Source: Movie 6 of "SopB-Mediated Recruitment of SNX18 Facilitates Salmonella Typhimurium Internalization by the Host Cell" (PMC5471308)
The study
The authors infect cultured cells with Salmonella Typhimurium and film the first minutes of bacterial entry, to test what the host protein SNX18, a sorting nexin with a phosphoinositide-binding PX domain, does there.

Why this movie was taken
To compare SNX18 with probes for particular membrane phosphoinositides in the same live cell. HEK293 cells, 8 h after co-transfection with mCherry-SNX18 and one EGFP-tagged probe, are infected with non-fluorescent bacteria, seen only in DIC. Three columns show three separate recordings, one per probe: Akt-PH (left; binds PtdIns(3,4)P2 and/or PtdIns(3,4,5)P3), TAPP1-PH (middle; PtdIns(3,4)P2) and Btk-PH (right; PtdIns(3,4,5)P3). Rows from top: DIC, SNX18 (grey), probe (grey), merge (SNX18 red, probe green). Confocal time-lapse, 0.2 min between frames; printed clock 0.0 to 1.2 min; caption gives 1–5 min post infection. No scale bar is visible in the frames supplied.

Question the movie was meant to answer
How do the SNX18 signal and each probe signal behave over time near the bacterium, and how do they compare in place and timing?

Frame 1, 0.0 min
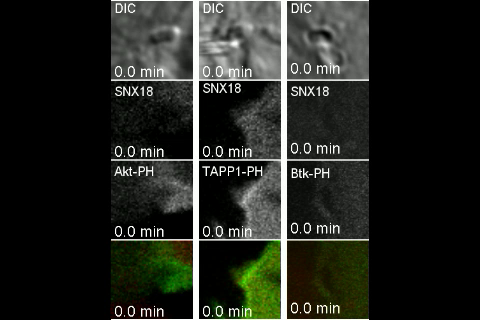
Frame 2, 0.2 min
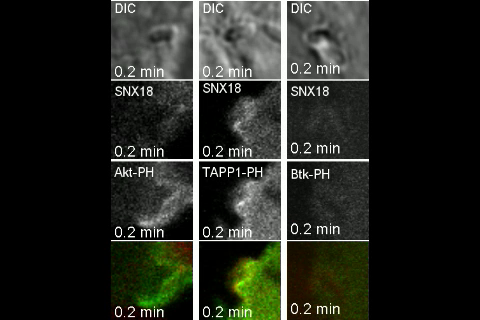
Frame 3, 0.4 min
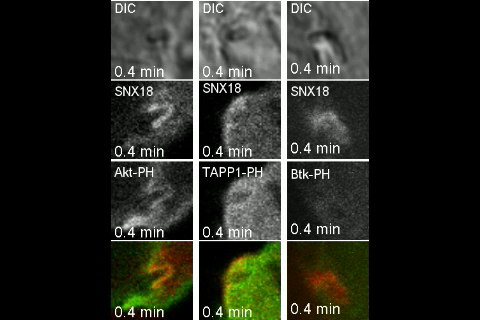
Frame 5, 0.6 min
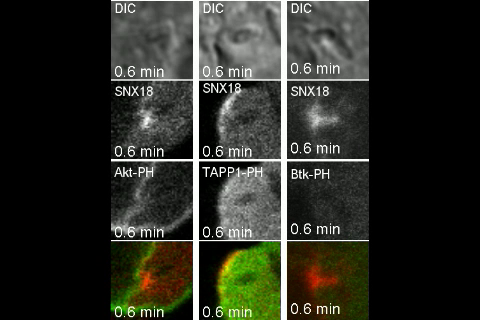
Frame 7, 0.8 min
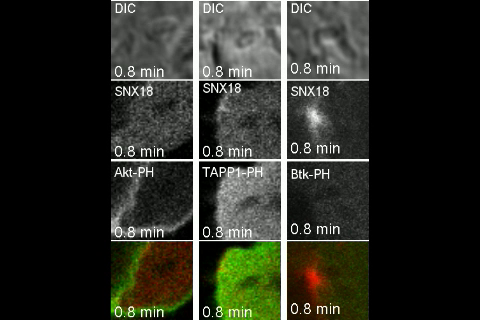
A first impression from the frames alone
Entry membrane may pass from an Akt-PH-bearing to an SNX18-dominated state within about 24 s. Seen: at 0.2 min Akt-PH appears to mark two converging limbs of a fold as well as the bright ruffle, while SNX18 is only a faint band. At 0.4 min SNX18 strongly outlines a hairpin in this area that Akt-PH traces weakly, and the brightest Akt-PH ruffle has no SNX18 above cytosol. At 0.6 min SNX18 is a focus and Akt-PH no longer traces the hairpin. Inference: the 3-phosphoinositide signal may come first on the fold and be converted or displaced as SNX18 loads, so SNX18 would read a later lipid, curvature or a protein partner rather than the richest Akt-PH pool. SopB or host phosphatases are possible converters. Alternatives are binding-site competition between SNX18 and the probe, or ruffle movement between channel exposures.

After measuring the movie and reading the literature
SNX18 peaks without matching lipid-probe peak during entry
In two filmed cells, the host protein SNX18 piles up briefly around an entering Salmonella bacterium more strongly than a lipid probe in the same cell, but the film does not show that one membrane state is converted into the other.

The decisive test is missing: with no neutral membrane marker, signal per membrane cannot be measured, and the membrane at 0.2 min cannot be shown to be the membrane at 0.4 min. The evidence is one entry event in one Akt-PH cell, with one TAPP1-PH cell as a partial comparison.

Salmonella makes its host fold membrane around it. The first reader saw this fold pass from an Akt-PH-bearing to an SNX18-dominated state within about 24 s and suggested conversion or displacement.

The pictures are real, but the order is softer than described. At 0.2 min Akt-PH marks a V, and SNX18 is already on it, weakly. At 0.4 min SNX18 outlines a hairpin that Akt-PH also traces, mostly within 2 px. With jittered lines, SNX18 about triples on both limbs (51 to 151; 55 to 173). Raw Akt-PH is steady there but falls at the apex/bend (100 to 75), which favours the reader. Above the flanks, Akt-PH falls in none of three segments. At 0.6 min the SNX18 focus lies 4-11 px inside the Akt-PH contour; Akt-PH has no clear ridge there but remains above cytosol. The brightest Akt-PH ruffle lacks an SNX18 ridge.

The cell changes as fast as the signal: the apex moves about 14 px, SNX18-filled area climbs from 4% to 74% of the crop, and DIC decorrelates. Bleed-through is unlikely because bright SNX18 gives no Btk-PH signal.

In the TAPP1-PH cell the SNX18 edge band rises from 1.09 to 1.77 times cytosol and drops to 0.95 at 0.8 min; TAPP1-PH rises from 0.68 to 0.95 and stays at 0.96. The probe rises with SNX18, though less, and does not leave with it. That speaks against the probe being lost as SNX18 loads. Movies 2 and 3 have no probe and only show the SNX18 burst.

Best explanation: a brief SNX18 burst on closing membrane that already carries Akt-PH, ending as a focus that may be the closing neck. Neck identity and cause are untested.

The source paper shows these stills and a diverging plot, calls recruitment simultaneous and proposes competition. SNX9 concentrating at necks within a wider PI(3,4)P2 pool is known for clathrin pits; sequential lipid breakdown is known in ruffles. What remains new is small.

A by-product: whole-panel integration resembles the published curves in two of three columns, so the Fig. 8A plot may partly record the cell entering the crop. The ROI is not specified, and the Btk column does not fit.

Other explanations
1. Sequential lipid conversion on the fold (the reader's reading), about 10%. For: raw Akt-PH fall at the apex/bend; weak Akt-PH at the 0.6 min focus; TAPP1-PH within SNX18-hot pixels dips from 1.34 to 1.14 times cytosol at 0.4 min (different pixel sets); the paper infers a later transition to PtdIns3P from fixed cells. Against: no fall above flanks in 3 of 3 segments; TAPP1-PH edge band rises with SNX18. Enzyme tests (sopB mutant, PtdIns3P probe in the same cell) do not exist here.
2. Competition or displacement of the probe, about 10%. For: proposed by the authors from attenuated SNX18 bursts. Against: shared ridges at 0.4 min and TAPP1-PH rising with SNX18. Not excluded at 0.6 min.
3. Different membrane or optical section at each time, about 15% as main cause, probably a contributor. For: cell fills the crop, DIC decorrelates, the Akt-PH rim vanishes at 1.2 min. Against: cannot alone explain the same-frame separation at 0.6 min.
4. Movement between channel exposures: disfavoured at 0.2-0.4 min (best shift 1 px); not tested at 0.6 min.
5. Bleed-through or saturation: unlikely. In the Btk column SNX18 reaches 235 while Btk-PH stays at 62-73 at the 99.5th percentile.

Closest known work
Nearest: PMC5471308 (source; opened): same recording, SNX18 burst and diverging plot; reads it as simultaneous recruitment and competition. Left as new: only the pixel-level detail that SNX18 rises without a matching Akt-PH rise on the fold and that its focus lies inside the Akt-PH contour (1 cell).
PMC5481832 (opened, passages): SNX9, paralogue of SNX18, concentrates at clathrin-pit necks although PI(3,4)P2 is spread over the whole intermediate. Same principle; different protein, scale and pathway.
PMC4179697 (opened, passages; review): sequential PI(3,4,5)P3 to PI(3,4)P2 to PI3P to PI in macropinocytic ruffles; no SNX18 in the passages read.
PMC3136525 (opened, passages): SopB-dependent Akt recruitment to Salmonella ruffles, suggested to be through PI(3,4)P2; no SNX18 in the passages read.
PMC2966440 (opened, passages): SNX18 on early macropinosomes; no paired probe kinetics in the passages read.

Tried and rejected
TAPP1-PH row-wise rim band: rim/cytosol below 1 for the probe because the edge ramp is included; it nevertheless shows TAPP1-PH 0.46, 0.66, 0.73, 0.87 rising from 0.2 to 0.8 min, as does a check. The 95th-percentile measure shows it nearly flat (1.39-1.63). My first draft called TAPP1-PH flat; the band measures do not support that, so the claim is narrowed to 'rises less'. A bacterium-centred box (SNX18 up to 7.8-fold, Akt-PH 1.4 falling to 0.5) looks like an exchange but is confounded by cytosol filling the box and the rim moving out. The ratio map is high over the whole SNX18-containing interior, so a high ratio on the hairpin alone is not special. The 0.6 min cross-correlation maximum lay at the search limit and is not used.

